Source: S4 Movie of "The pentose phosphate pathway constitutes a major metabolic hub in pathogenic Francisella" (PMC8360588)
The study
F. novicida is a bacterium that can live inside macrophages. The authors inactivate, one at a time, genes for enzymes of the bacterium's pentose phosphate pathway, a route of sugar metabolism, and test how each mutant behaves in culture and inside host cells.

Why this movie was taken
It is one of a set of time-lapse films, one per strain (wild type and four mutants). Here the bacteria lack tktA, which encodes transketolase. The hosts are J774.1 mouse macrophage-like cells with a red nuclear marker (mKate2). The bacteria constitutively express GFP (green). Cells were infected at 100 bacteria per cell for 1 h in high-glucose medium, washed, then kept in gentamicin, which kills bacteria outside cells. Single panel: grey phase image with red and green overlaid, 20X objective, IncuCyte S3. One image every 20 min for 48 h; printed clock in hours:minutes, with 0 taken after infection and washing. Scale bar 200 µm.

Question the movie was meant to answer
What happens over time to the green bacterial signal and to the macrophages when the bacteria lack tktA?

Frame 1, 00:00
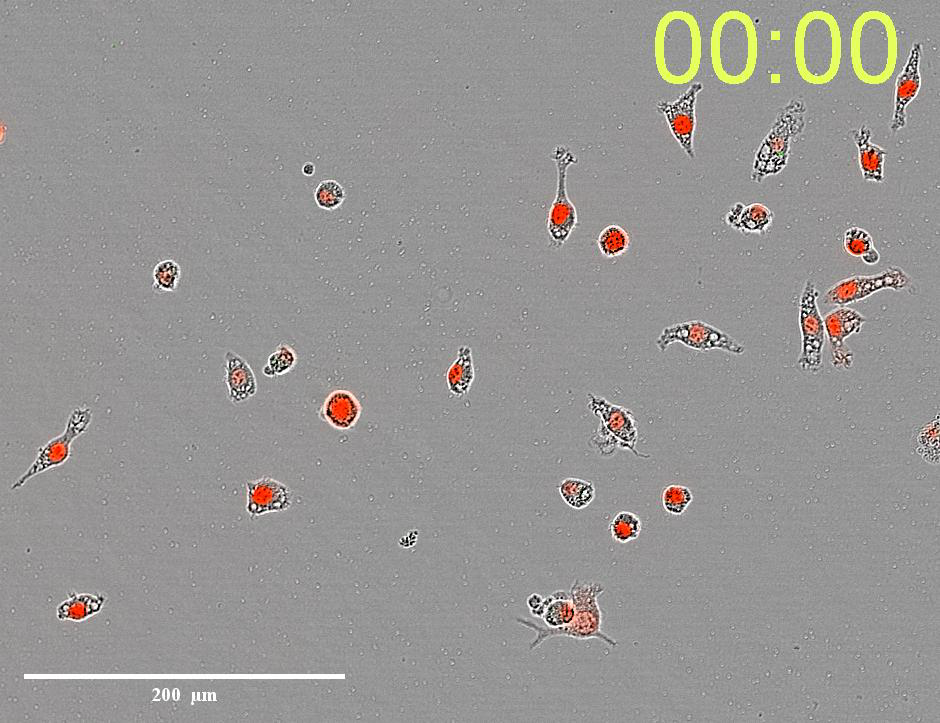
The macrophages have just taken in bacteria, and what happens next depends on whether those bacteria can grow inside them. In other work, *F. novicida* is phagocytosed, breaks out of the phagosome using its type VI secretion system (PMC5481754), and multiplies in the cytosol, where its DNA can trigger the AIM2 inflammasome and lytic host death. Growth there needs carbon and biosynthetic precursors. Transketolase moves two-carbon units between sugar phosphates, linking glycolytic intermediates to ribose-5-phosphate for nucleotides and erythrose-4-phosphate for aromatic compounds. The movie tests whether bacteria lacking it can still multiply. Because GFP is constitutive, a rising signal should mainly report bacterial mass, and gentamicin restricts that growth largely to the intracellular population.

At this point the bacterial load is at or below what a 20X objective can detect: GFP is almost absent apart from a small spot in a vacuole-rich macrophage, despite the high inoculum. That does not mean the other cells are uninfected. The 28 or so macrophages are sparse, and many are spread or elongated with processes and full of vesicles, while others are rounded. Most retain nuclear mKate2, at varying levels. The rounded cells could be loosely attached, preparing to divide or stressed, and a few small fragments suggest some cells were already damaged.

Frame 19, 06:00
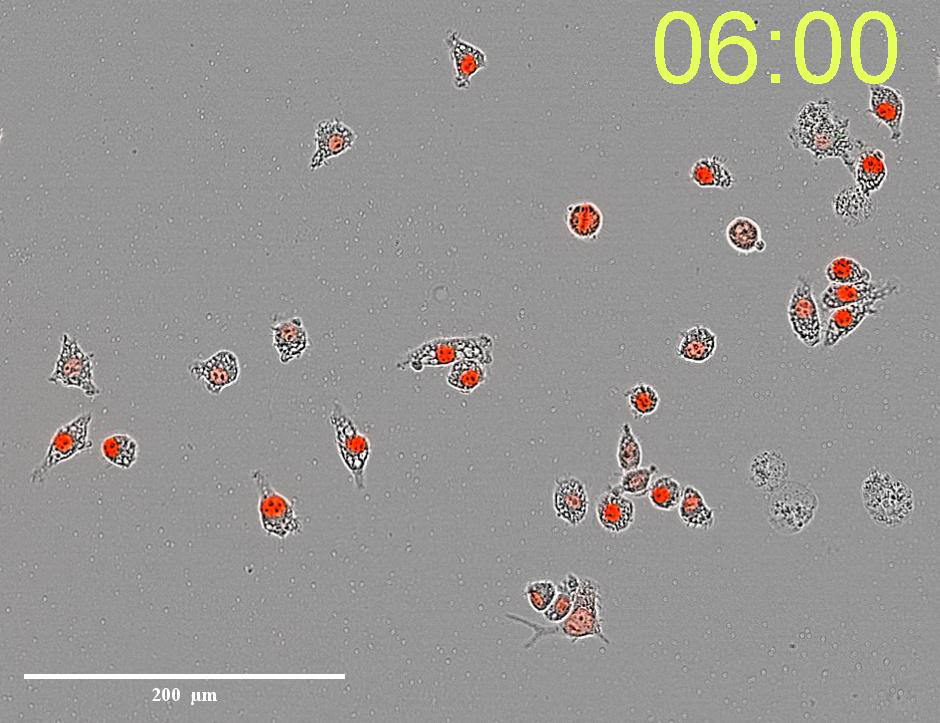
The mutant bacteria show no detectable outgrowth in the first six hours. The one GFP spot stays with the vacuole-rich macrophage, which has spread into a broad granular cell with a dim nucleus, but the spot has not grown. It probably marks a few bacteria that persist without multiplying. Elsewhere GFP is absent, which fits little or no net multiplication, but a delay, killing of bacteria or a load still below detection would look the same.

Most hosts keep nuclear mKate2, crawl and reshape. A large rounded body with two nuclear masses appeared near the centre at 01:40, moved far within each 20 min and was gone soon after 02:40, so it was a floating cell or clump rather than a host dividing in place. Another host is now round with a bar-like nuclear signal, possibly mitotic, so some earlier rounding may have been division rather than stress.

A minority are flat, granular ghosts without mKate2, as expected when membranes rupture and contents leak. Some appeared in the field already as ghosts and probably drifted in. Pyroptosis is possible, but these images cannot identify the pathway. One ghost vanished beneath a live macrophage between about 02:40 and 04:20, probably by engulfment, so dead-cell counts may underestimate deaths.

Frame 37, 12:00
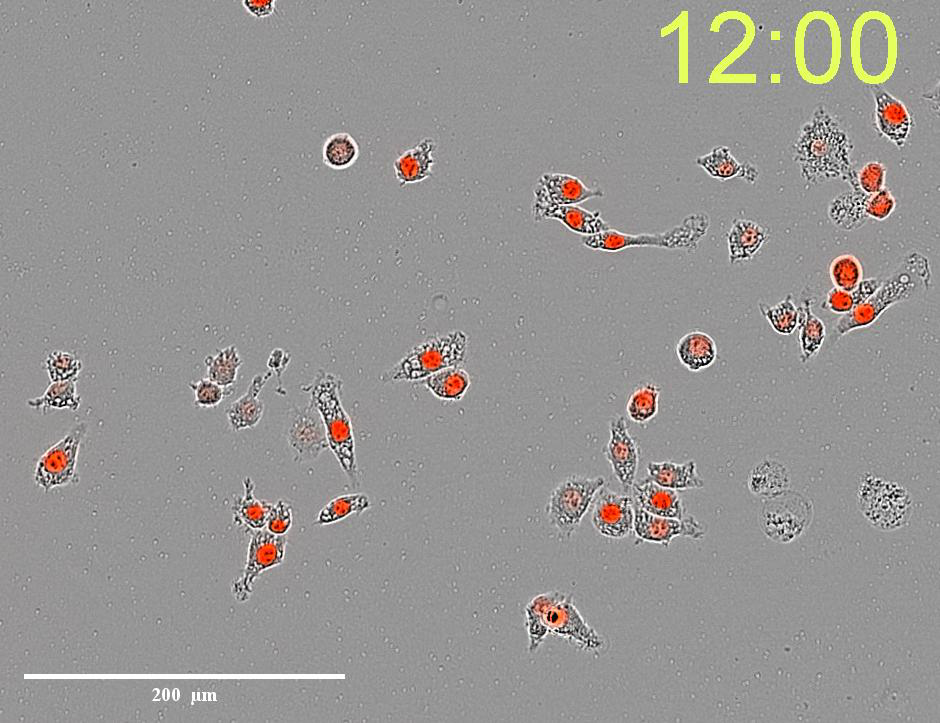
The host population is growing while the bacteria are not visibly growing. mKate2-positive macrophages have risen from just over 30 to about 37, largely through division. The cell with the bar-like nucleus split by 07:00, confirming mitosis, and the dim rounded cell nearby also became two. Later, other cells gave rise to daughter pairs, including one beside the upper ghost between 11:00 and 12:00. Several cells are round now, probably for the same reason.

GFP shows no sustained rise. The spot in the broad granular macrophage at upper right was still visible to about 09:00 and has now faded to background. That cell keeps a dim nucleus and extends processes, so it survived its visible bacteria, which were probably killed or diluted rather than multiplying. Twelve hours without outgrowth makes a short lag less likely and fits a replication defect, although clearance or poor entry could look similar.

Death is sparse. In the lower cluster, a spread macrophage contracted and fragmented from about 07:00, leaving a dark, compact body against a surviving neighbour, probably being engulfed. This looks more apoptosis-like than ghosting, but its cause is unknown.

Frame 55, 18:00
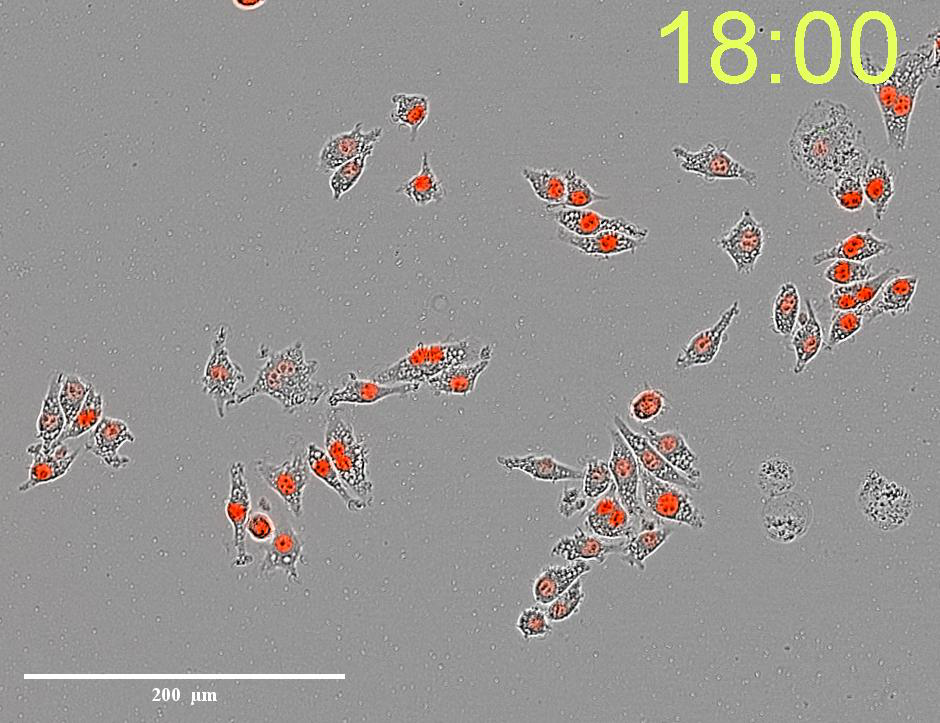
The macrophages keep proliferating while the mutant bacteria still show no outgrowth. mKate2-positive hosts rise from about 37 to just over 50, and GFP stays essentially undetectable. Several cells that were round at 12:00 had given rise to daughter pairs by 13:00, including the isolated one at upper left, supporting mitosis rather than stress. At 18 hours, whatever bacterial load remains is not visibly blocking host division.

Some divisions probably fail at the last step. Two large, vacuole-rich macrophages each had one nucleus at 15:00, then two separated, dimmer nuclei at 16:00. By 17:00 the two nuclei lay side by side, apparently in one cell body. This suggests incomplete cytokinesis, although overlapping or re-fused daughters could look similar. Binucleate cells also occur in uninfected macrophage lines, so infection need not be the cause.

Death remains sparse. Three ghosts beyond the reach of neighbours are unchanged, whereas the one beside the upper-right daughters is no longer distinct, probably engulfed or covered.

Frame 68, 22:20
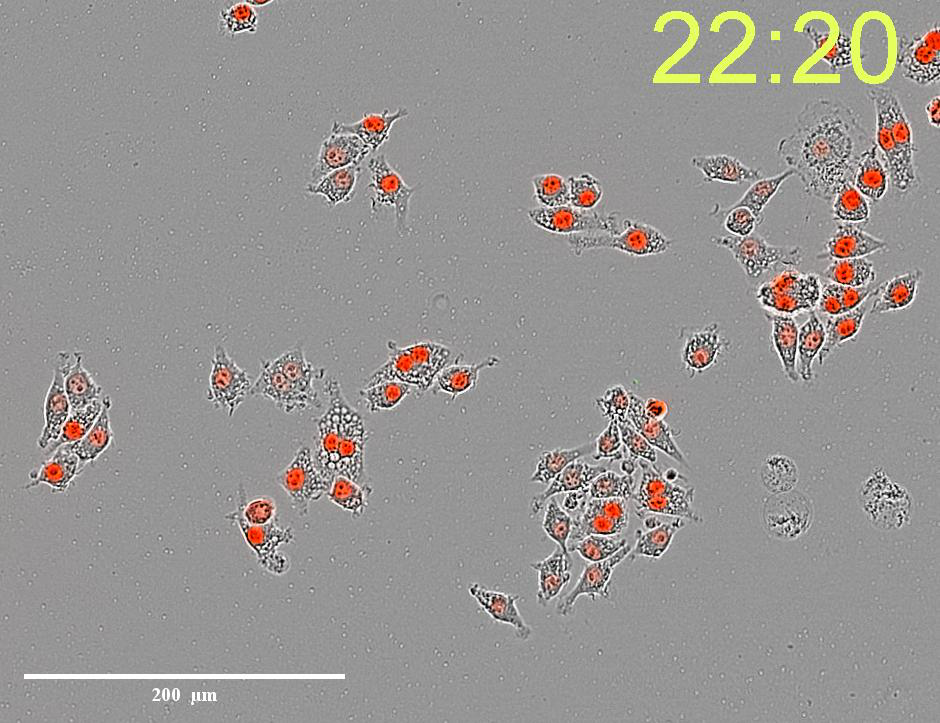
The hosts are still proliferating, and the bacteria still show no outgrowth at 22 hours. The only GFP among nearly 60 macrophages is an isolated speck just outside the top edge of the lower cluster; a similar one lay at its lower tip at 22:00, and neither lasted two frames, so they are drifting debris or noise rather than intracellular foci. In the upper right, one spread macrophage rounded and became two daughters by 19:20, and its upper neighbour rounded at 21:00 and was a pair by 21:40. At least three more divided in the lower cluster between 18:40 and 20:40. A fourth there rounded at 19:00, separated two nuclei, and by 20:00 held both side by side in one body, another probable cytokinesis failure. Mitotic rounding here resolves within about an hour.

That speed argues against mitosis for the hosts that stay round. The one above the lower cluster never divided; it blebbed and shrank into a compact, mKate2-bright body by about 20:00, which looks like apoptosis. Another, lower left, stays round for over four hours, so it may be arrested, dying or engulfed. One of its neighbours collapsed at 20:20 into dark fragments that shrank away within an hour, without GFP.

The two large central cells still contain paired nuclei, which strengthens the case for failed cytokinesis. A bright multinuclear clump appears abruptly beside the right-hand cells; it probably drifted in rather than forming there.

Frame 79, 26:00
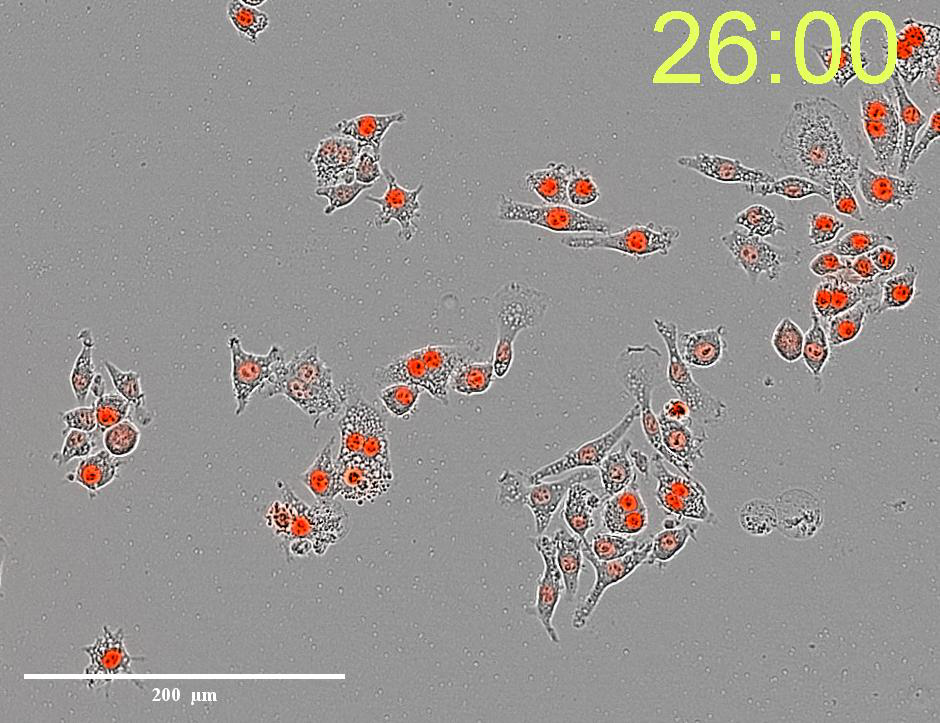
The macrophages keep dividing, and the *tktA* mutant still shows no outgrowth at 26 hours, with GFP undetectable. In the right-hand group, two macrophages were round at 24:00; the lower was a daughter pair by 24:20 and the upper by 24:40. A third showed two separating chromatin masses at 25:20 and had become daughters by 26:00. Hosts now number about 65, including one newcomer at lower left.

Death continues at a low level. The lower-left cell that stayed round is now broken into dark, mKate2-bearing pieces, favouring failed mitosis or apoptosis over delayed division. Another macrophage rounded beside the large binucleate cell and now looks condensed against it, perhaps being engulfed. Neither shows GFP, so bacterial overgrowth is an unlikely cause.

The multinuclear clump was floating: it crossed the field and left. On the way it displaced dead hosts. The outermost isolated ghost was against it at 22:40 and gone from its place by 23:00. At 23:40 the clump sat beside the lower-left cells, and it left behind a granular body without mKate2 that still clings to one of them. That body is probably the carried ghost, so ghosts can move and are not proof of death where they lie.

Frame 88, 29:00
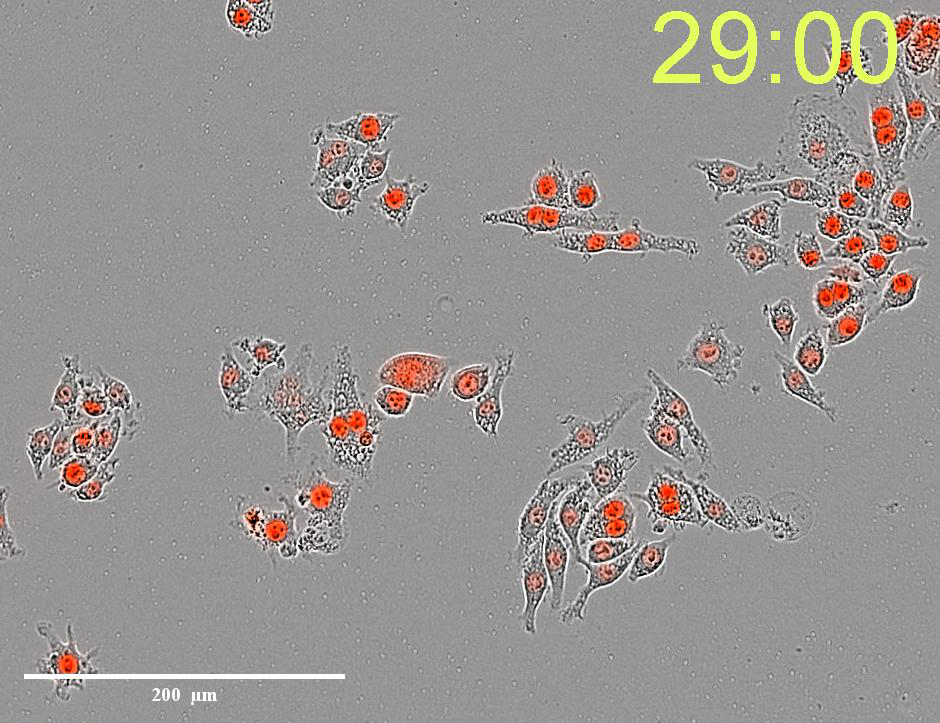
The macrophages are still cycling and clearing their dead, and the *tktA* mutant shows no outgrowth at 29 hours: GFP remains undetectable among roughly 70 hosts. Several hosts divided, including one at left that was two rounded daughters by 26:40 and one at right that had split by 27:00. Both elongated macrophages also divided, but the upper one's nuclei have drawn together in what looks like one body, perhaps another failed cytokinesis.

Binucleate cells are now entering mitosis. A pale one left of centre rounded into one large sphere at 28:00, had pinched into three or four lobes at 28:20, and had respread as one body by 28:40. It therefore seems to have attempted a division more than two ways and then abandoned it. The central binucleate macrophage has now contracted, and within 20 minutes mKate2 escaped both nuclei and filled the cell. Probably both nuclear envelopes broke down together at mitotic entry, which supports a shared cytoplasm. Dying nuclei could also leak, but the cell keeps the protein and a sharp outline, unlike a ghost.

The condensed corpse beside the other binucleate cell was outside it at 27:20, lay over the host by 27:40 and has since shrunk, which strengthens the case for engulfment. The mKate2-bright body above the lower cluster is gone too, probably eaten.

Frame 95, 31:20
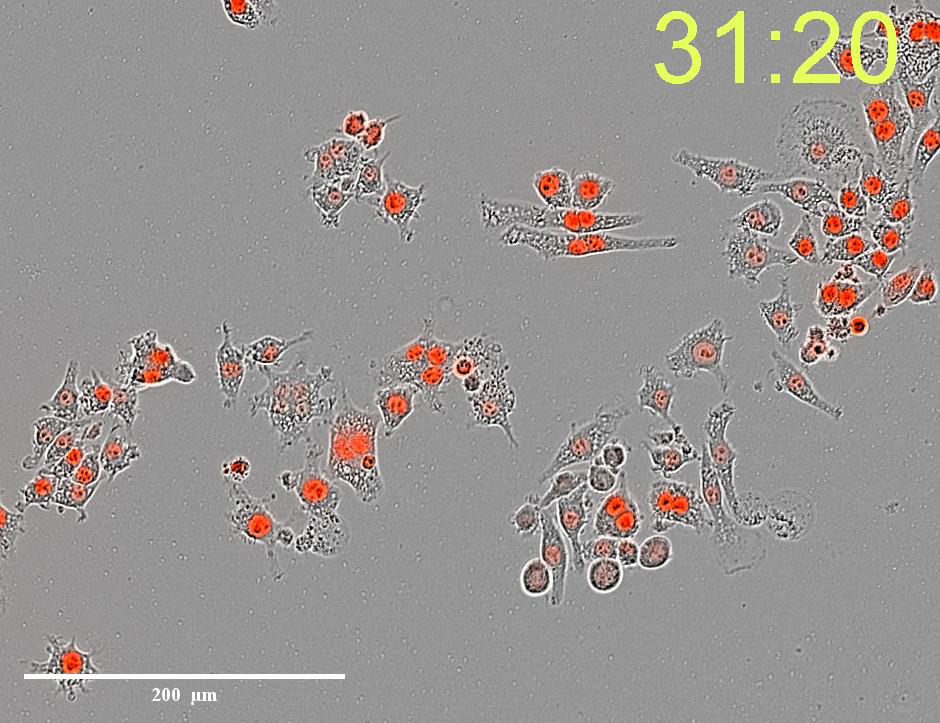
The central binucleate macrophage was in mitosis, and it divided its chromosomes more than two ways. At 29:20 the body became lobed, by 29:40 it had pinched into about three parts, then it spread again as mKate2 returned to nuclei; by 30:40 three nuclei sat in apparently one cytoplasm. The pale cell that did the same at 28:20 now holds about four small nuclei. Extra centrosomes from an earlier failed division probably built a multipolar spindle, as in other tetraploid cells (PMC3208627), and cytokinesis then regressed. The other binucleate cell lost its nuclear mKate2 boundary by 31:20, probably entering mitosis too. Both elongated macrophages now hold close-paired nuclei, so the lower one probably failed cytokinesis as well, although it looked divided at 29:00.

Ordinary division continues: a cell in the upper-left group became two within 20 minutes, and several in the lower cluster are round or newly paired. Hosts number roughly 75.

Death rises slightly. The central cell's right-hand neighbour blebbed by 30:40 and shrank against another macrophage. In the right-hand group, a bright-nucleus cell condensed at 30:20 into a compact, mKate2-bright body. Its neighbour rounded at 30:00, was two-lobed at 30:20, then blebbed violently instead of separating, so its mitosis is failing. GFP remains undetectable, so *tktA* mutant outgrowth is an unlikely cause.

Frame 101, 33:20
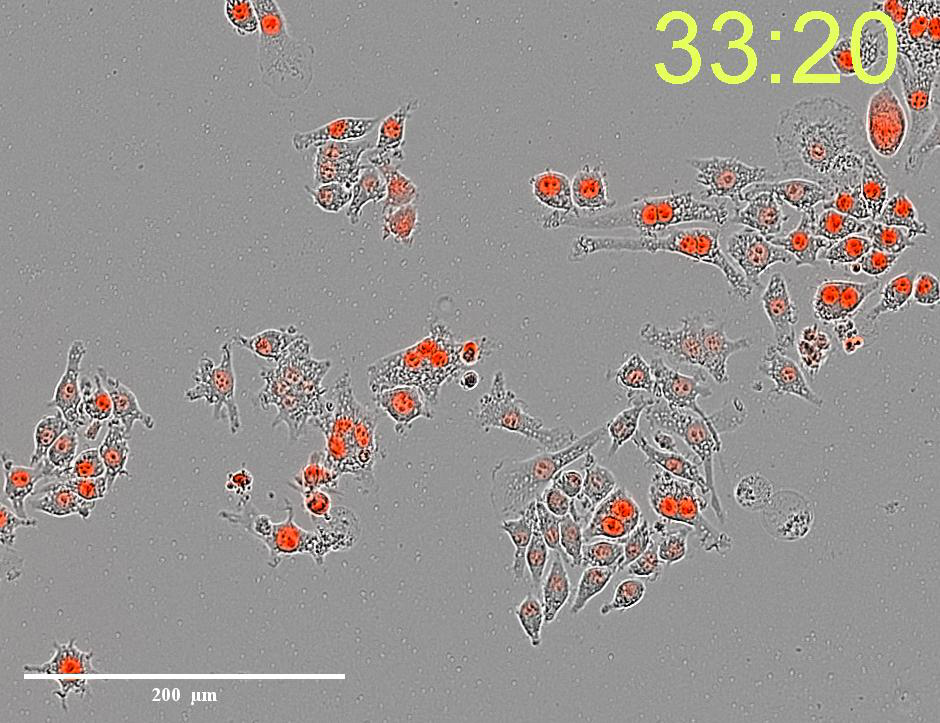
The second large binucleate macrophage was indeed in mitosis, and it failed in the same way as the pale and central ones. It rounded by 31:40, pinched into about three lobes by 32:00, then respread; by 32:40 several nuclei shared what looks like one cytoplasm. The repeat strengthens the multipolar-spindle explanation. The corpse it appeared to have engulfed stayed with it throughout. A paired-nucleus cell at upper right is now one ovoid with diffuse mKate2, probably starting the same process.

The elongated macrophages crawled roughly 50 to 70 µm into the right-hand group with their nuclei still side by side, as expected if each is one binucleate cell.

Ordinary two-way mitosis is faster: the upper-left host, round at 33:00, is a pair now. It does not always finish, however. A host between the lower and right-hand clusters was in late division at 32:40, but by 33:20 its two nuclei lay in what looks like one body. Most rounded lower-cluster cells have respread, often as pairs, and hosts number just over 80. In the right-hand group the condensed corpse gave off a faint halo of mKate2 at 33:00, as expected when a dead cell finally ruptures, while the blebbing cell is still contorting. GFP remains undetectable, so *tktA* mutant outgrowth is still absent at 33 hours.

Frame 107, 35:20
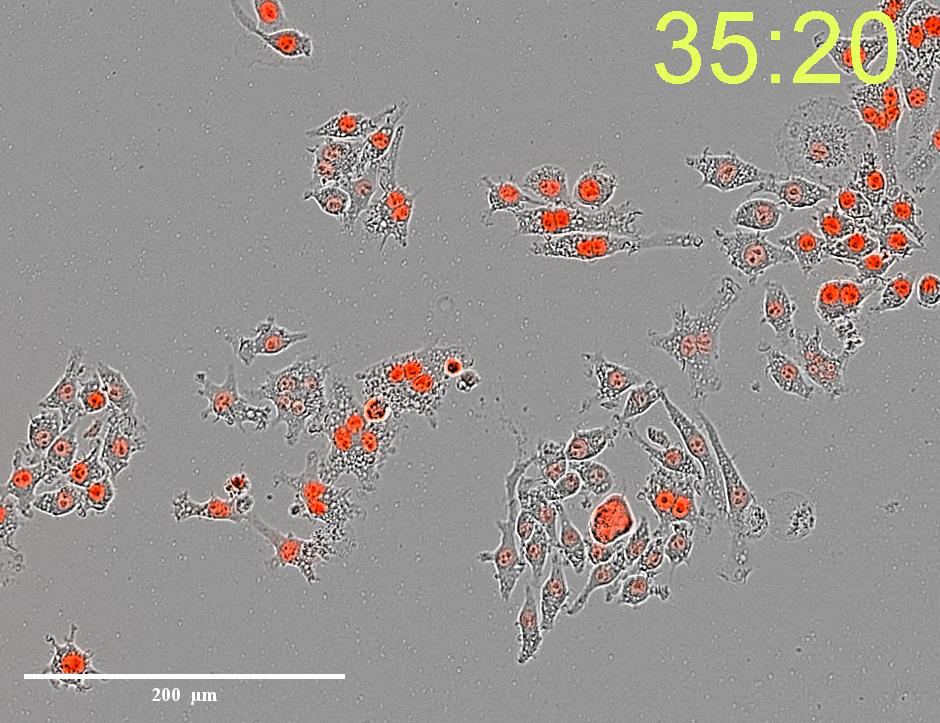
Incomplete cytokinesis is now recurring among the hosts, while the *tktA* mutant still shows no outgrowth: GFP remains undetectable at 35 hours among roughly 85 macrophages. The upper-right ovoid cell was entering mitosis, as suspected. It became lobed by 33:40, then respread with several nuclei in apparently one body, the fourth cell here to do so. A binucleate cell in the lower cluster gained diffuse mKate2 by 35:00, so it has probably begun the same cycle. The upper-left pair I called ordinary division at 33:20 now looks like one body with two close nuclei, so that division probably failed too. A lower-left host that split at 33:20 likewise drew its two nuclei together by 34:20.

Other hosts still separate cleanly. The macrophage above the elongated cells filled with mKate2 at 33:40 and had split by 34:00; one at lower left did so between 34:40 and 35:00.

The blebbing cell of the right-hand group was alive: after about four hours it flattened at 34:40 with several small nuclei, as expected if it left mitosis without dividing. By contrast, the neighbour of the second multinucleate cell condensed abruptly at 34:20, shrank, and now lies against the central multinucleate cell, perhaps being engulfed. This looks apoptosis-like, again without GFP.

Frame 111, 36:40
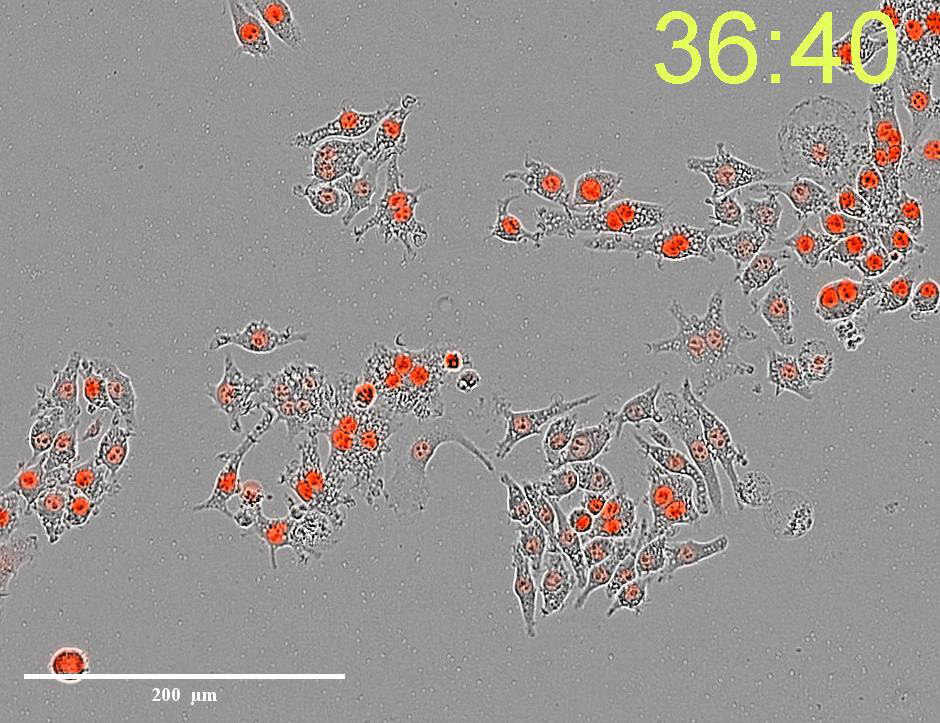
The hosts keep dividing, and the *tktA* mutant shows no sustained GFP rise at 36:40 among roughly 85 macrophages. The lower-cluster binucleate cell was in mitosis, but with a different ending: it had pinched into several lobes by 35:40, and by 36:40 two small mononucleate cells appear separated from a sibling that holds at least two nuclei. A multipolar division can therefore probably cut off some daughters here instead of regressing completely.

Two adjacent macrophages at the edge of the right-hand group rounded together by 35:40, had become four round daughters by 36:00 and respread by 36:40. Such synchrony suggests that they were recent sisters.

A lower-cluster macrophage crawled about 30 µm per 20 min toward the multinucleate cells, with a broad front and a trailing tail; corpses there may attract it, but that is a guess. The isolated lower-left host has rounded since 36:00, so mitosis or death remains open. Below the right-hand group, the cell with several small nuclei contracted at 35:40, then swelled into a pale granular disc and lost much of its mKate2 by 36:40. It probably died soon after its failed mitosis, without GFP.

